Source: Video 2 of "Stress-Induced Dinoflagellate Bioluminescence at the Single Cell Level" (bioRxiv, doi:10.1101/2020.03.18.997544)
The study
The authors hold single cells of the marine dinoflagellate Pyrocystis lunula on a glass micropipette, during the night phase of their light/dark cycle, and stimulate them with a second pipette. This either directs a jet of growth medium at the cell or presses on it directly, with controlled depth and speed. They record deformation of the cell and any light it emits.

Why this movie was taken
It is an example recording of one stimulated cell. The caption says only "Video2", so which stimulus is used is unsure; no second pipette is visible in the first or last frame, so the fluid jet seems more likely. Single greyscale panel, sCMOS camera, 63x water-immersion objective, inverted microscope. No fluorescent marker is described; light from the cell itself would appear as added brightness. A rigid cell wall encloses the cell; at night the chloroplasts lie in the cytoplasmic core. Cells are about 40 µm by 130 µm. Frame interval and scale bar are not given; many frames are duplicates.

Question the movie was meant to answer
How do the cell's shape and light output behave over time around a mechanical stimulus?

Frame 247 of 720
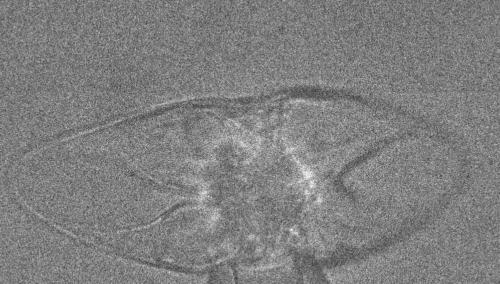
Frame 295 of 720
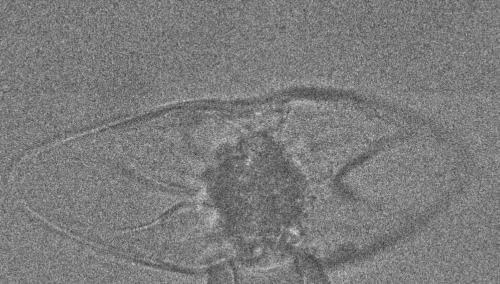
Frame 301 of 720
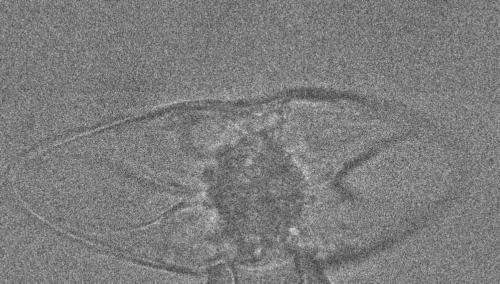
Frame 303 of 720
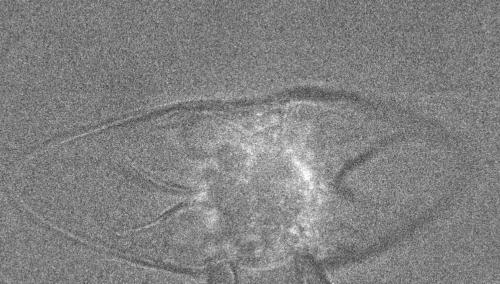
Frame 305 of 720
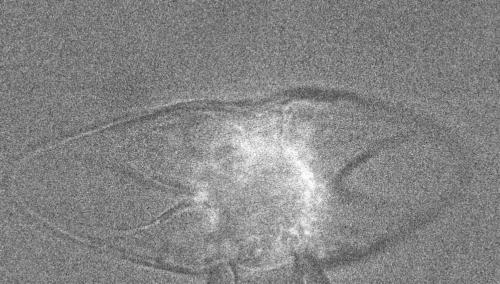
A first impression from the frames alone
The second flash is much stronger than the first, although the wall has barely moved. Seen: the first flash only greys the core over (247) and has gone by 295-299. The second (301-319) hides the chloroplast mass almost completely. Between them the wall creeps in by only about 1% of the cell's width. With a full-size, all-or-none response, depletion would make a repeat flash smaller, and shrinking flashes are described for another recording from this study. Inference: the first event may have been a partial response (few scintillons, short proton entry) that primed the cell, for example by leaving calcium raised. Alternatively, the second may have been driven by a stronger stimulus that is not visible here.

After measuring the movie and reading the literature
Dim first flash, much brighter second flash
In one recording of one glowing alga, dented by what is most likely a water jet, a weak flash was followed soon after by one at least four times brighter although the wall had crept only slightly further in; neither of the study's two other movies shows this, and what caused it is untested.

What could not be tested comes first. There is one jet recording, one cell and one pair of flashes. No jet-force record, calcium signal, raw photon count or second jet cell exists here, so the cause of the larger second flash stays open.

Dinoflagellates flash when deformation of the cell surface triggers, through calcium and an action potential, proton entry into light organelles. Repeated flashes are expected to shrink as substrate runs out. In this cell of Pyrocystis lunula the second is instead much larger. Light over the core rises 18.7 grey levels (48 sd) at frames 241-251, decays almost fully, then rises 83.9 from 301 to 319. Background is constant, and bright values are compressed by the display, so the ratio of 4.5 is a minimum. Both begin in the same place, under the dent and along the margin facing the right-hand tip (r = 0.90); the second then gains a further stage away from the dent. The wall advances 3.4 px between onsets, 1.7% of cell width rather than 1%.

Several measurements count against a priming story. The wall nearly pauses after flash 1 and re-accelerates just before flash 2, so renewed deformation may have triggered it; yet its speed is similar to or lower than at flash 1, so speed alone does not predict a fivefold change. The cell's third and fourth rises are smaller, about 20 and 10 levels. In Video 3, 0 of 7 successive pairs grows, and its first flash also pauses in its rise, so two stages are not a mark of priming. Video 1 has one flash only. Video 3 is pressed by a pipette, so it shows that growth is not general without excluding it for slow jets. Flash 1 also decays faster than the paper's flashes if my inferred time scale is right.

Fig. 2c-f shows this same cell as one dark-to-bright sequence, and neither figure nor text mentions the dim flash. By eye, panel e precedes the first flash and panel f follows the second onset. The paper plots first flashes graded by depth and rate, so a weak first response to slow loading is ordinary.

For this cell, then, a partial first response is likely (75%), and priming is possible but unsupported (about 20%). Of the papers opened, related species show a different or smaller second flash; the classic Noctiluca papers were not open. Paired matched dents at 0.1-2 s intervals in many cells, with calcium imaging and a jet record, would decide.

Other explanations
1. Renewed deformation or unseen jet change. For: the wall nearly pauses (0.009 px/frame relative to flanks at 249-281) and re-accelerates (0.047 at 281-297) just before flash 2; absolute speed also rises, and again at 377-393 near the third rise; constant pump setting but uneven wall advance. Against: speeds at the two onsets are similar or lower, not five times higher; strip displacement shows no step (0.8-1.0 px per 8 frames); whole-cell shift from 291 to 321 is only 0.4-0.5 px. 40%.
2. Threshold or recruitment crossed by further creep. For: two-stage rise spreading from the dent. Against: Video 3's first flash also pauses in its rise (54.5, 56.8, then 97), so a two-stage rise is not specific to a second flash. 25%.
3. Priming by flash 1 (calcium). For: short interval, residue +2.3. Against: no growth in Video 3; no calcium data; one pair. 20%.
4. Display artefact: rejected, background constant and compression works the other way; <3%.
5. Depletion by an earlier capture flash: rejected, the second would be dim too.

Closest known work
Nearest opened: the source preprint 10.1101/2020.03.18.997544 (same cell, graded first flashes, shrinking successive flashes). Left as new: one unreported dim-then-bright pair in its own movie. 
PMC12486207 (opened by passages): P. fusiformis first and second flashes differ in form; peak intensity often rises with shear (citing Widder and Case 1981). No dim-then-bright pair in the passages read. 
PMC13103706 (opened by passages): Polykrikos second flashes peak at about a quarter of the first; opposite direction. 
PMC5298346 (opened by passages): action potential and proton channel; mechanism only. 
PMC11177854 (opened by passages): first-flash kinetics only. 
PMC2225713, PMC2225803 (Noctiluca, Eckert and co-workers): tried, not open. From memory, unchecked, the older Noctiluca work discusses facilitation, so no claim of priority is made.

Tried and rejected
Per-frame rescaling and splices. Saturation as cause. A sudden wall snap at 301. A surge pushing the whole cell (0.4-0.5 px from 291 to 321, 0.7 px from 281; a small surge is not excluded). Wall tracking in checks jumped lines under the glow and was replaced; a check ended in an error after printing positions, a check's flank-relative rates have errors of 0.006-0.02 px/frame. Time scale: 4.7 ms per file frame is inferred from Video 3's spacing against Fig. 3a; it gives 0.28 s between onsets, but flash 1's decay (61 ms) is then much shorter than the paper's 140 ms; 9.4 ms would give 0.56 s and 0.12 s. Lengths kept in pixels because the Fig. 2c bar makes the cell longer than the text's 130 um.

